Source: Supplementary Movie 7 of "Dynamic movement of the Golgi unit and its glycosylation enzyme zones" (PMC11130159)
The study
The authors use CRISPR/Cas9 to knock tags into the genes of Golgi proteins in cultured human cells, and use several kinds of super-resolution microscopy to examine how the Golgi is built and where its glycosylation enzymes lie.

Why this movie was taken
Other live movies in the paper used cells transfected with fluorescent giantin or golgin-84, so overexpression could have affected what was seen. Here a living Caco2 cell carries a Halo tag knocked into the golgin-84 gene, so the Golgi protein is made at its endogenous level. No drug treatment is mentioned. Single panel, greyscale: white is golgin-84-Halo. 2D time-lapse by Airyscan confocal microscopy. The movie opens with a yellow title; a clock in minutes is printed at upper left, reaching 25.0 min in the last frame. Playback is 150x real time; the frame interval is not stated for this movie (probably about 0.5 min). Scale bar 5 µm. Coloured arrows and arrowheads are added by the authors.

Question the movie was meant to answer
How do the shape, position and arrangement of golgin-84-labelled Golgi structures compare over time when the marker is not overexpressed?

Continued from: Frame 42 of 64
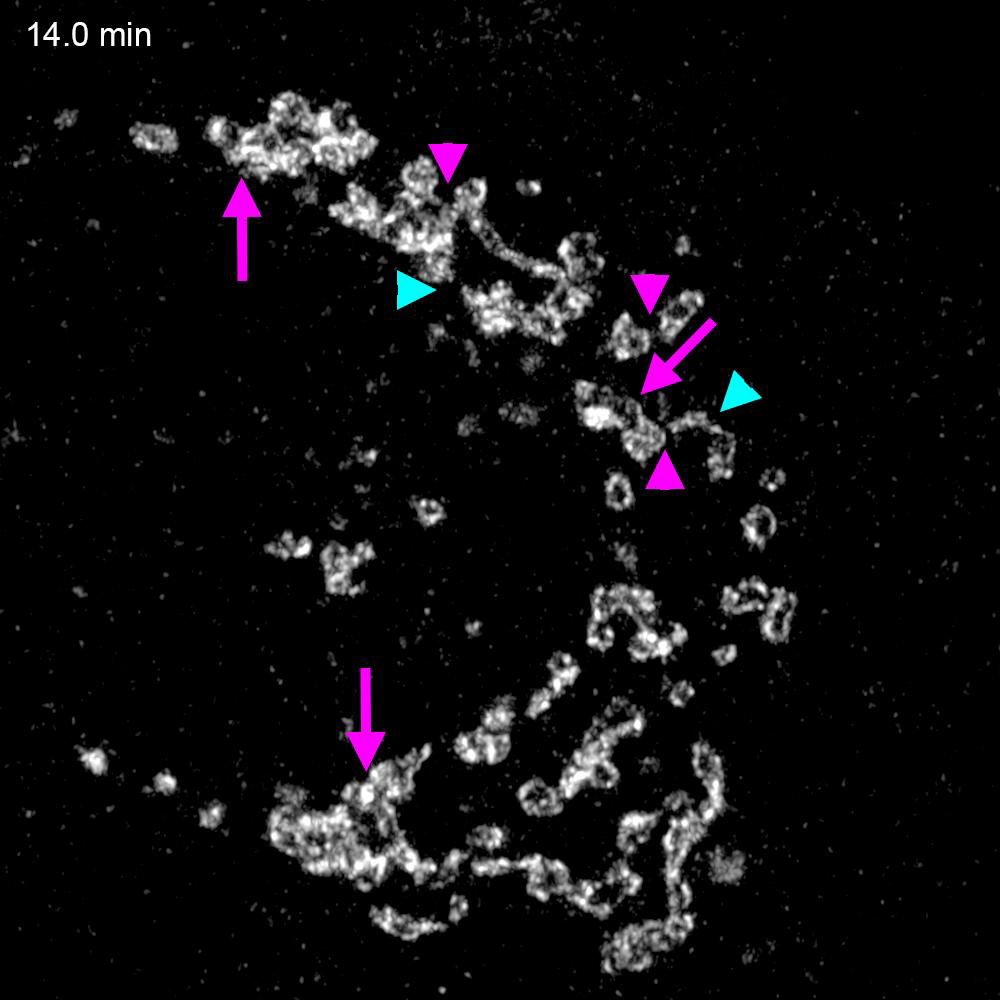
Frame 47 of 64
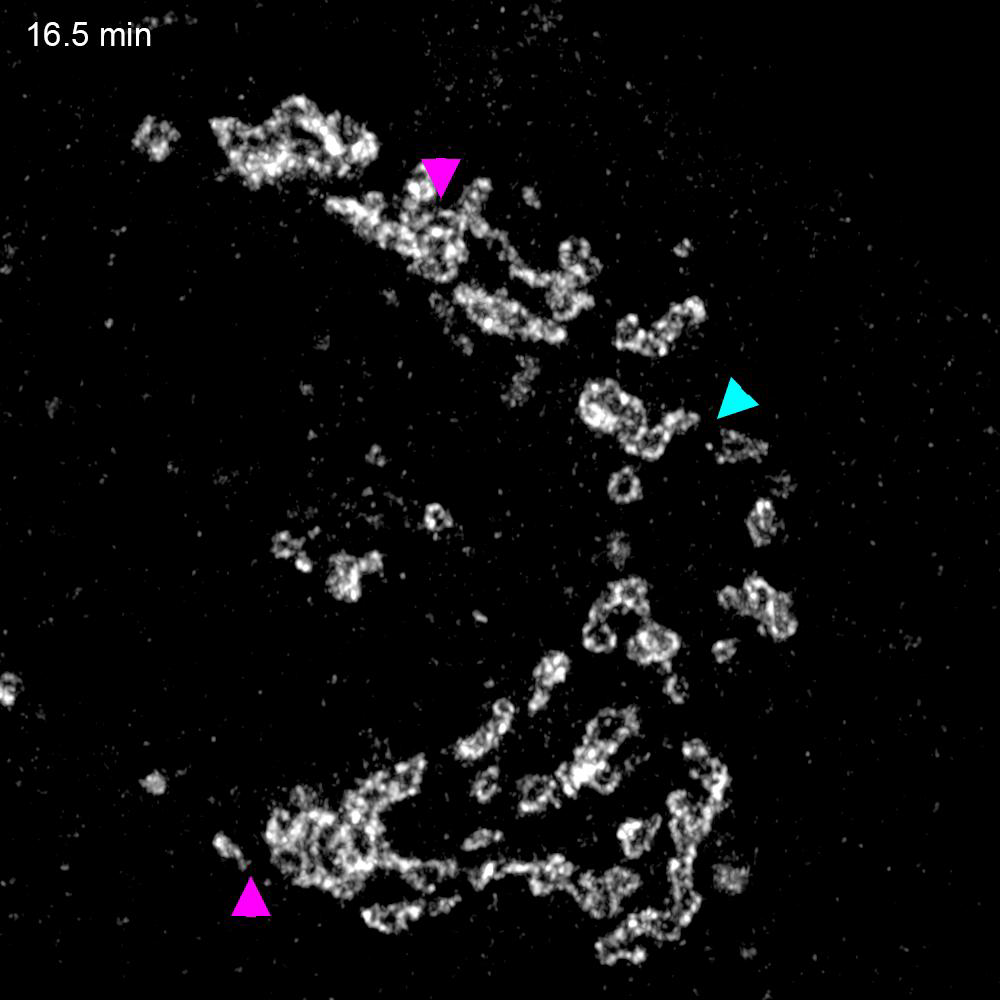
The Golgi keeps its overall layout while swapping membrane between units, and it now rejoins a pair that had come apart. The two rings of the two-lobed element, separate since 11.5 min, are linked by a thin strip at 14.5 min and stay joined at 16.5 min. Separation of that element was therefore reversible within about three minutes, between the same two partners.

The slender arm goes on changing. It bridges its original ring and the paired rings at 15.0 min, parts from that ring by 15.5 min, and at 16.5 min is continuous in outline with the paired rings. This supports a handover of membrane, although golgin-84 does not show luminal fusion. The donor ring moves off and dims, perhaps by leaving the focal plane.

In the lower network, the diagonal strand briefly links to its neighbour at 14.5 min, then loses it. Its forked end is followed by a separate small unit at 15.5 min, which fits fission.

Isolated units are mobile too: one moves nearly 4 µm away from the compact cluster between 14.0 and 15.0 min, while another elongates and approaches without touching it. Motor transport along microtubules probably drives such opposing moves.

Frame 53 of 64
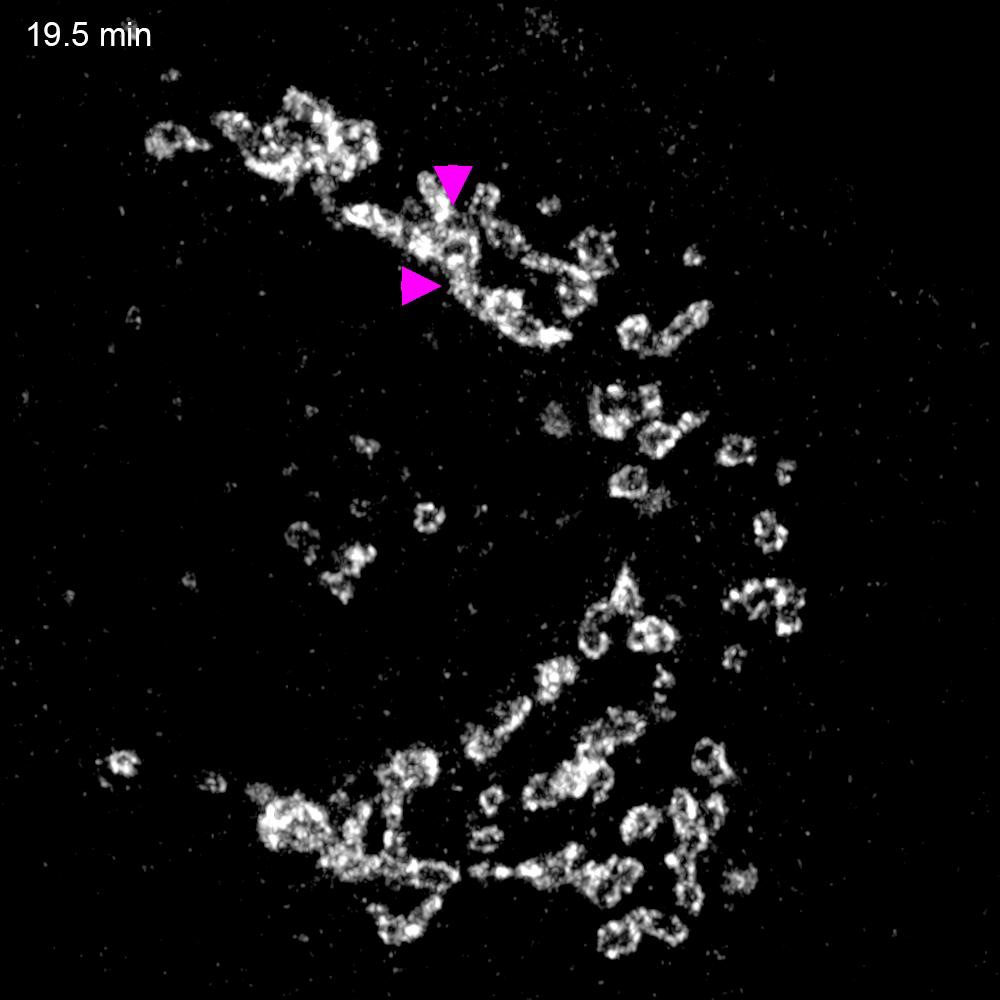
The Golgi takes in one outlying unit, rejoins its upper network and takes apart one of its lower chains. A small isolated unit moves to the compact cluster, touches it at about 17.0–17.5 min and is indistinguishable from it by 18.5 min. The unit that had run away from the cluster at 14–15 min now comes back about 4.5 µm between 17.0 and 18.0 min, then slows. Such fast reversal fits motors on microtubules, though no motor is labelled.

The compact cluster then reorganises: one arm rounds up by 18.0 min and by 19.0 min is held by a slender stalk, while the rest compacts. The diagonal chain spans to this arm at 19.0 min and has broken again by 19.5 min. The beaded thread reconnects by 17.0 min and opens again by 19.5 min, when the long outer chain has also broken into separate rings.

In the upper network, the loop approaches the middle group from 17.5 min and is again continuous with it by 19.5 min, reversing the break at 13.0 min. A faint bridge now also links the middle group to the end cluster. The donor ring brightens again, supporting a focus change earlier. The paired rings are opening at their junction, with the transferred arm on one of them, so even lasting links appear reversible.

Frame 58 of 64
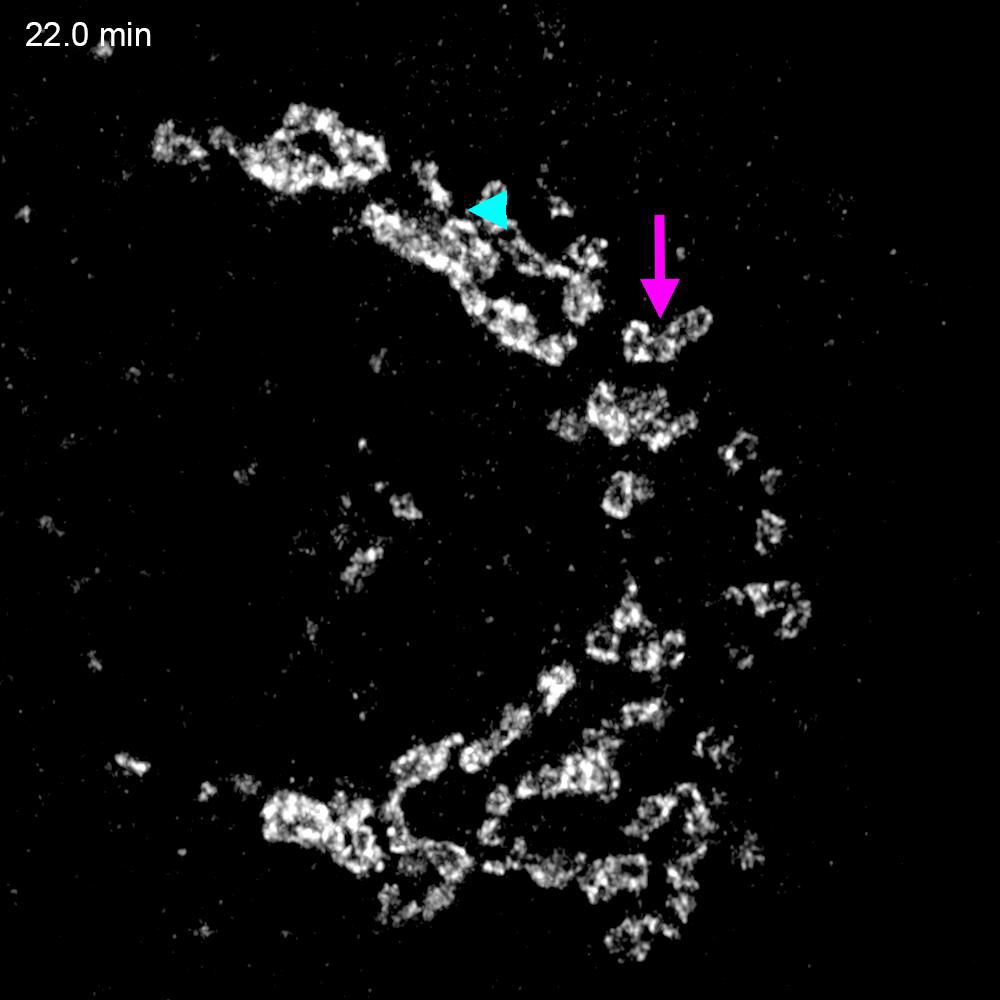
The Golgi is again trading links, breaking some in the upper network while forming others below. The faint bridge between the end cluster and the middle group is lost by 21.0–21.5 min and the gap widens, while the end cluster keeps its circuit around an opening, so losing that link does not scatter it. The loop stays joined to the middle group. A short projection standing on the middle group thins from about 20.5 min and is almost detached at its base by 22.0 min, as if pulled. Nearby, the rejoined two-lobed element broadens at its waist, which fits closer union of its two rings but not proof of it. The paired rings part visibly at 20.0 min and are back in contact by 22.0 min.

In the lower network, the diagonal chain draws up to the stalked arm. Two lone small rings meet each other and then the inner chain by 21.5–22.0 min. The arch below the stalked arm separates from the compact cluster, and its lower edge meets a previously detached arc. The beaded thread closes at 20.0 min and reopens by 21.5 min. Weak tethers or fine membrane bridges under motor tension probably explain these reversals, though golgin-84 cannot distinguish them.

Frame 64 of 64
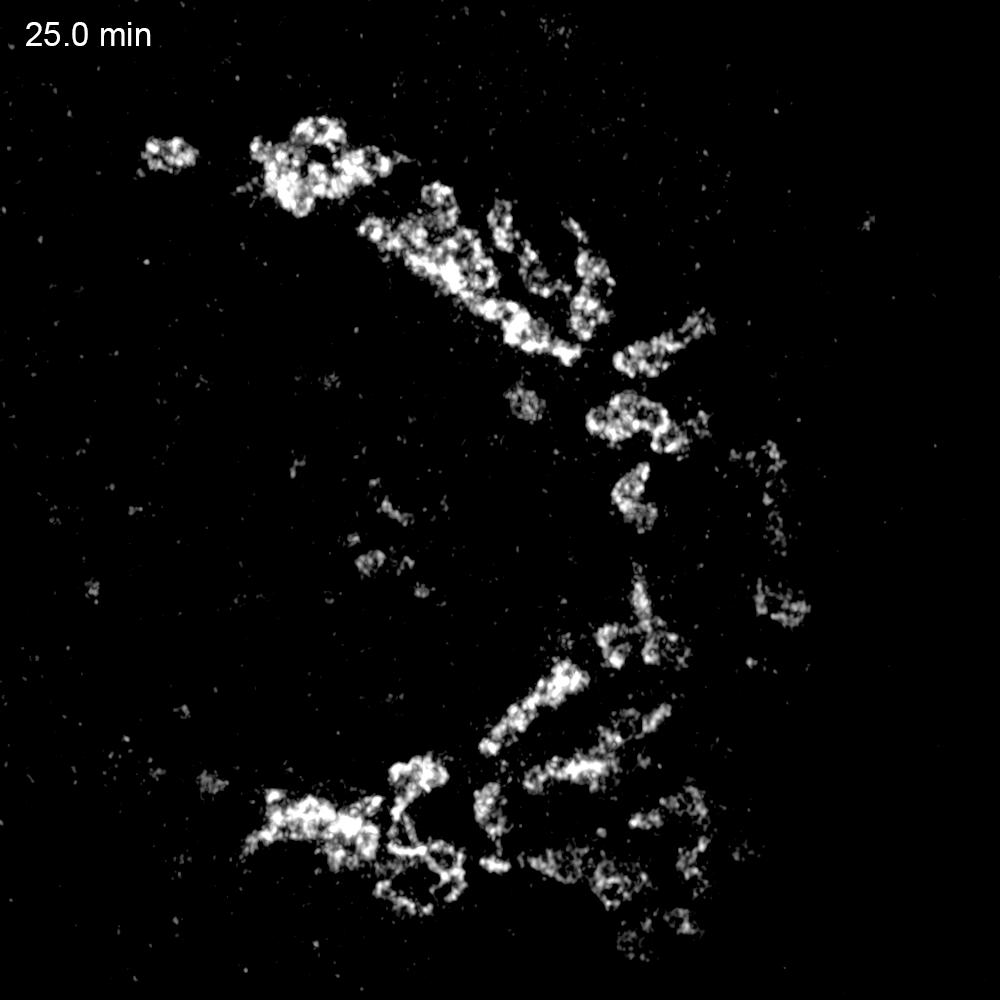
The Golgi ends the movie still swapping links, and a unit that had been let go is recovered. In the upper network, the short projection is clear of the middle group from about 22.5 to 23.0 min, touches it again by 23.5–24.0 min, and rests on it as a small ring at 25.0 min. The two-lobed element, which came apart and rejoined earlier, ends as one nearly straight rod.

In the lower network, the diagonal chain closes into one continuous strand reaching the stalked arm at 23.5 min. By 24.0 min it has let go of the arm, but its own segments remain together as a rod, so the junctions along one chain differ in strength. Below the stalk, the arch and the formerly detached arc now enclose a single opening, so pieces from two different chains have joined into a loop. The outer units dim unevenly while the middle of the network holds its signal, which fits loss of focus more than loss of golgin-84.

Over 25 minutes, endogenous golgin-84 reports a Golgi that keeps its broad layout while local contacts turn over within minutes, so this mobility does not require marker overexpression. Motors and weak tethers or membrane bridges remain the likely cause, untested here.

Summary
The Golgi modifies cargo, adding and trimming sugars, in stacked cisternae that in other cells are joined laterally into a ribbon. Endogenous golgin-84, known mainly from cisternal rims, outlines this Golgi as many ring-like units, typically about 1 µm wide and 1.4 µm long, in chains, clusters or alone. Units keep changing partners while the broad layout persists. One two-lobed element shows a full cycle: its waist thins by 6.0 min, its two rings part at 11.5 min, rejoin at 14.5 min and end as one rod. In the lower network, a strand parts from the compact cluster at 0.5 min, rejoins by 4 min and breaks again by 12.5 min after thinning. In the upper network, a thin bridge becomes a separate small oval by 8.5–9.0 min, which then touches the middle group at about 14 min. One unit's arm reaches a neighbouring pair of rings at 12.0–13.0 min and remains there, without its donor, at 16.5 min. Pulling by motors on weak tethers or thin membrane bridges probably drives this, but neither motors, microtubules nor lumens are labelled. In other cells the ribbon is a balance of forming and cutting the membranes between stacks, with dynein and microtubules drawing out the tubules (PMC9263219).

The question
The movie answers clearly for this cell that shape and local arrangement change within minutes, while the larger layout changes slowly. Rings elongate, bend and regroup (0.0, 6.0, 13.0 and 16.5 min; frames 1, 26, 40 and 47). In the upper network, the loop and the middle group are joined at 9.0 min (frame 32), parted at 13.0 min (frame 40) and continuous again from 19.5 to 25.0 min (frames 53 and 64). Overexpression is therefore not needed for this behaviour, and the authors mark the same kinds of event in a Caco2 cell expressing tagged giantin (Supplementary Movie 4). Whether overexpression alters the rate or extent is only partly addressed, because that cell carries a different marker, and here there is one cell in one plane. Late dimming and poorly resolved rings make the last frames less reliable.

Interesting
The two-lobed element's rings part and rejoin with each other, and the arm changes partner (11.5–16.5 min); either could move membrane and enzymes between units. I am fairly sure of the changes in contact, but unsure of fission or fusion. Photoactivating a luminal or enzyme marker in one ring, with fast 3D imaging, would test it.

Outlying units beside the lower network move both ways. One joins the compact cluster at about 17.0–18.5 min; another runs nearly 4 µm away in one minute (14–15 min) and returns about 4.5 µm in one minute (17–18 min). These speeds fit motor transport, but a single capture does not establish retrieval of detached units. Tracking relative to the nucleus with labelled microtubules, with and without dynein inhibition, would test this.

Ring-like units of similar size survive repeated regrouping up to at least 16.5 min, so they may be building blocks joined by weaker links. Modelling of the endothelial Golgi likewise predicts mini-stacks, single or in stable pairs, that continually link and unlink (PMC9102599). I am moderately confident, though optical sectioning affects apparent size. Measuring units in 3D, photobleaching enzymes across junctions, and acutely depleting golgin-84 or GRASP proteins would test whether units and links are separately controlled.

